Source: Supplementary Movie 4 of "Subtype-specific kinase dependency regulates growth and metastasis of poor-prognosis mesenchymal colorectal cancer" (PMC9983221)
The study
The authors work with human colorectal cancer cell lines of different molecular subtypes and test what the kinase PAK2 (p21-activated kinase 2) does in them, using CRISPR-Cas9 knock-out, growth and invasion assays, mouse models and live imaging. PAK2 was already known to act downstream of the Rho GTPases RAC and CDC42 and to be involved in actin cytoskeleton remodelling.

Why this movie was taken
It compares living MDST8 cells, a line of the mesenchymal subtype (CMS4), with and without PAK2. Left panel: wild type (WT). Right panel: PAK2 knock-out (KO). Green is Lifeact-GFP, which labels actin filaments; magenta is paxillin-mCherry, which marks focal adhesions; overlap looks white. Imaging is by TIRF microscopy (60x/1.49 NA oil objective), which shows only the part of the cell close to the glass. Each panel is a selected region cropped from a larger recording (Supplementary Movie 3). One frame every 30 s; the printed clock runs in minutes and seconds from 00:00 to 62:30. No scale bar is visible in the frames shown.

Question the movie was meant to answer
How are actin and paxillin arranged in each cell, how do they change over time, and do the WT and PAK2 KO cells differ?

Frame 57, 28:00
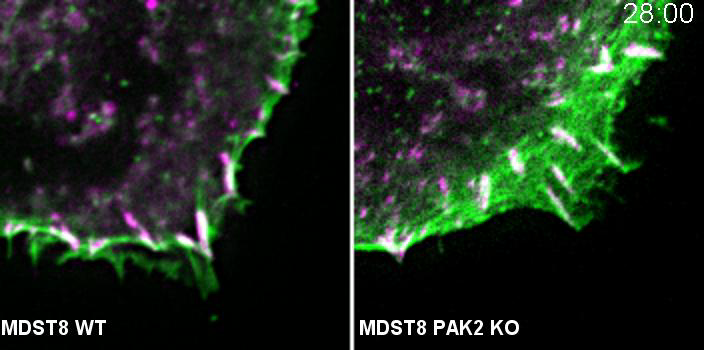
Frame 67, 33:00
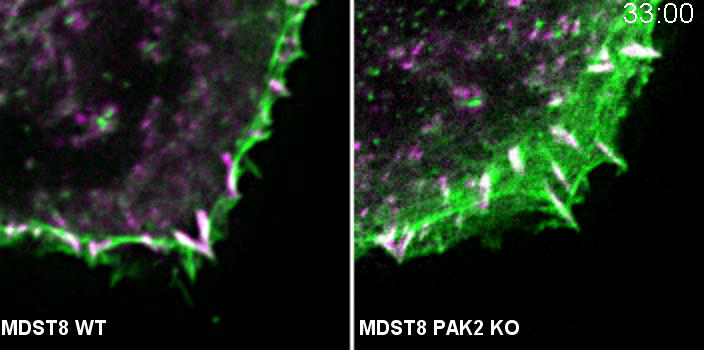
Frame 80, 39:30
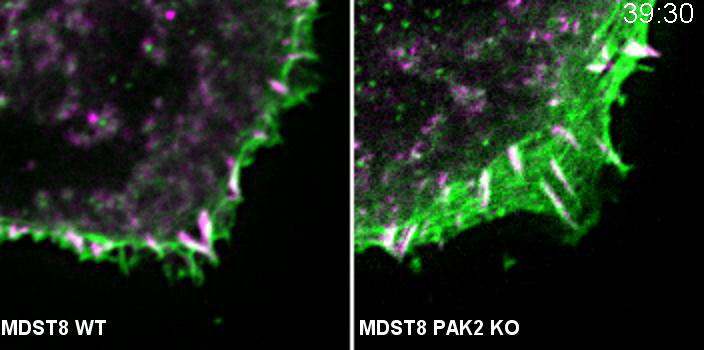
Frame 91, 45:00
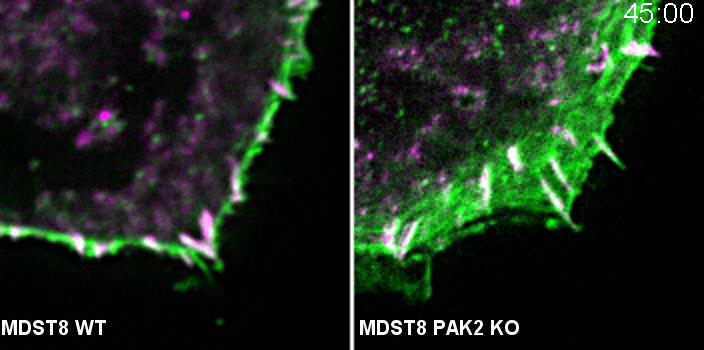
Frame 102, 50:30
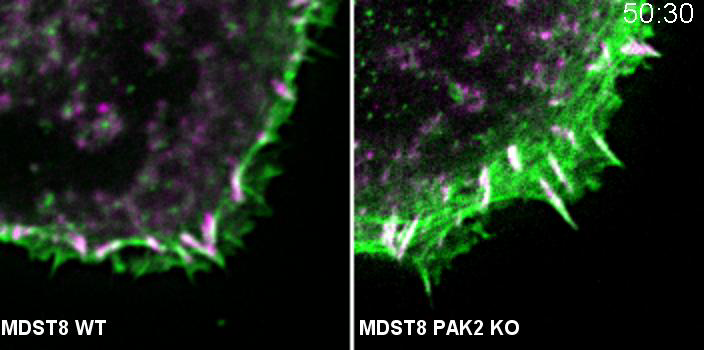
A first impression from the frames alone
WT protrusions often appear as detached patches, so WT may protrude mostly off the glass. Frames: curved or isolated Lifeact pieces lie beyond the WT edge with a dark gap (frames 47, 58, 61, 86, 93, 97). Extended fringes also appear or vanish within one 30 s interval. Established: TIRF loses membrane raised from the glass. Inference: WT may have an active ruffling skirt that touches down briefly, so the apparent WT/KO difference could be in how well lamellipodia adhere rather than in how much they protrude. This could reverse the simple reading that KO protrudes more.

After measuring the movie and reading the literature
Detached actin patches not unique to normal cell
Isolated bits of actin do flash up just beyond the edge of a normal colon cancer cell, perhaps where raised membrane touches the glass, but the one filmed MDST8 cell lacking PAK2 shows them too, so they do not by themselves explain the difference between the cells.

The cause proposed here cannot be tested in these files: no channel shows membrane above the glass. What follows concerns two wild-type cells and one knock-out cell of MDST8, plus one HuTu-80 cell of each genotype.

The edge of the MDST8 wild-type cell is a narrow, adhesion-studded rim from which actin-rich flaps and spikes flicker outward. Some appear as islands separated from the rim by a dark gap. They are real, though the piece in frame 47 is an arch still joined at one end.

The first reader suggested that wild type protrudes mostly off the glass, so that the knock-out merely sticks down better. If islands were the sign of this, they should be a wild-type feature. In MDST8 they are not unique to it: in the cropped movie they occur in 73 of 126 knock-out frames and 52 of 126 wild-type frames. In the whole-cell movie the knock-out falls within or close to the range of the two wild-type cells, and the order depends on threshold, so no ranking is claimed. HuTu-80 goes the other way: islands are much commoner in wild type, where they accompany filopodia. 

Do islands mark raised membrane? Possibly. The gap carries faint excess signal compared with matched empty frames, more than at mirrored places beyond the island, in 19 of 26 wild-type and 28 of 42 knock-out patches. Faint strands sometimes run back to the cell. A thin, flat sheet would look the same.

The clearer difference is in time. Fringe area keeps little memory over 30 seconds in both wild-type cells (0.24 and 0.25) and much in the knock-out (0.79; a check, threshold 25). This survives changes of baseline and splitting the movie. Fringe area per unit edge in the knock-out, 2.74, lies between the wild-type cells, 1.96 and 2.98. In HuTu-80 area memory also differs, but frame-to-frame overlap does not.

The authors already report rapid wild-type and slower knock-out turnover, and their kymograph contains the isolated specks without comment. I did not count filopodia and do not dispute that these are fewer. The nearest opened work shows that poorly anchored lamellipodia ruffle; PAK2 depletion has been reported to slow attachment, which sits awkwardly with better adhesion in the knock-out.

Verdict: the patches are real and touchdown is plausible, but the reversal of the genotype comparison is unsupported. TIRF at 30 seconds cannot separate shorter contact from faster disassembly. Faster TIRF alternated with widefield, on several cells, would.

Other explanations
1. WT has an off-glass ruffling skirt and KO protrusions adhere better. For: WT area has little memory at 30 s, KO much (autocorrelation 0.18-0.46 in 2 WT cells v 0.73-0.79 in 1 KO); HuTu-80 WT has more detached pieces. Against: MDST8 KO also has patches. Needed test (widefield/IRM) cannot be run. 25%.
2. Faster true assembly and disassembly in WT, flat on the glass (authors' 'rapid turnover'). For: same turnover data. Against: does not by itself give a gap. Not separable from 1 in TIRF at 30 s; 50% as the main cause of the turnover difference, mixtures likely.
3. Flat protrusion with little Lifeact between tip and edge. For: faint gap signal fits this equally. Against: filled fringes at frames 95, 102, 104 are bright. 25% as the cause of the gaps.
4. Shed fragments. Against: half the analysed patches last about one frame, some show links back. Under 7%; the fixed dot is debris.
5. Threshold or compression artefact. Pieces are visible in raw frames, full movie and split channel; under 3% for existence, but the WT/KO order of their amount does depend on threshold.

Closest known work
Nearest opened: PMC4167701 (passages): fibroblasts on soft gel lacking stable edge adhesion show significant lamellipodial ruffling, locally suppressed by filopodial adhesions. Same: poor anchoring goes with ruffling. Different: confocal, no PAK2, no detached TIRF patches.
PMC9983221 (source, passages opened): same turnover difference; no discussion of TIRF visibility found.
PMC6868145 (passages): PAK2 in focal adhesions; depletion slows attachment; different cells. It leans against 'KO adheres better'.
PMC7407199, PMC8266394, PMC11676821 review: opened in passages; protrusion and adhesion generally, not this.
PMC4285862, PMC8042924: search abstracts only.
Left as new: only the count that detached TIRF patches occur in an MDST8 PAK2 KO cell as well as WT, and the area/turnover numbers.

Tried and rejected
Against my reading: HuTu-80 WT has far more detached pieces than KO; at threshold 15 and 12% of rim, MDST8 WT cells equal or exceed KO; order of outside area flips with window; HuTu-80 next-frame overlap does not differ (0.46-0.48 WT, 0.43-0.45 KO) although area autocorrelation does (0.10-0.34 v 0.60); a third of gap tests go the wrong way.
Discarded: checks (interior spots counted), HuTu KO in a check (neighbouring cell) and WT right-cell frame counts there (static dot), replaced by checks. A check returned no output. A check gap test lacked a halo control; checks added a distal control, edge matching and a per-frame test.
Withdrawn: 'KO does this at least as often' as a general statement. Searches 18, 19, 23-25, 31-33 found no report of this reading for PAK2.

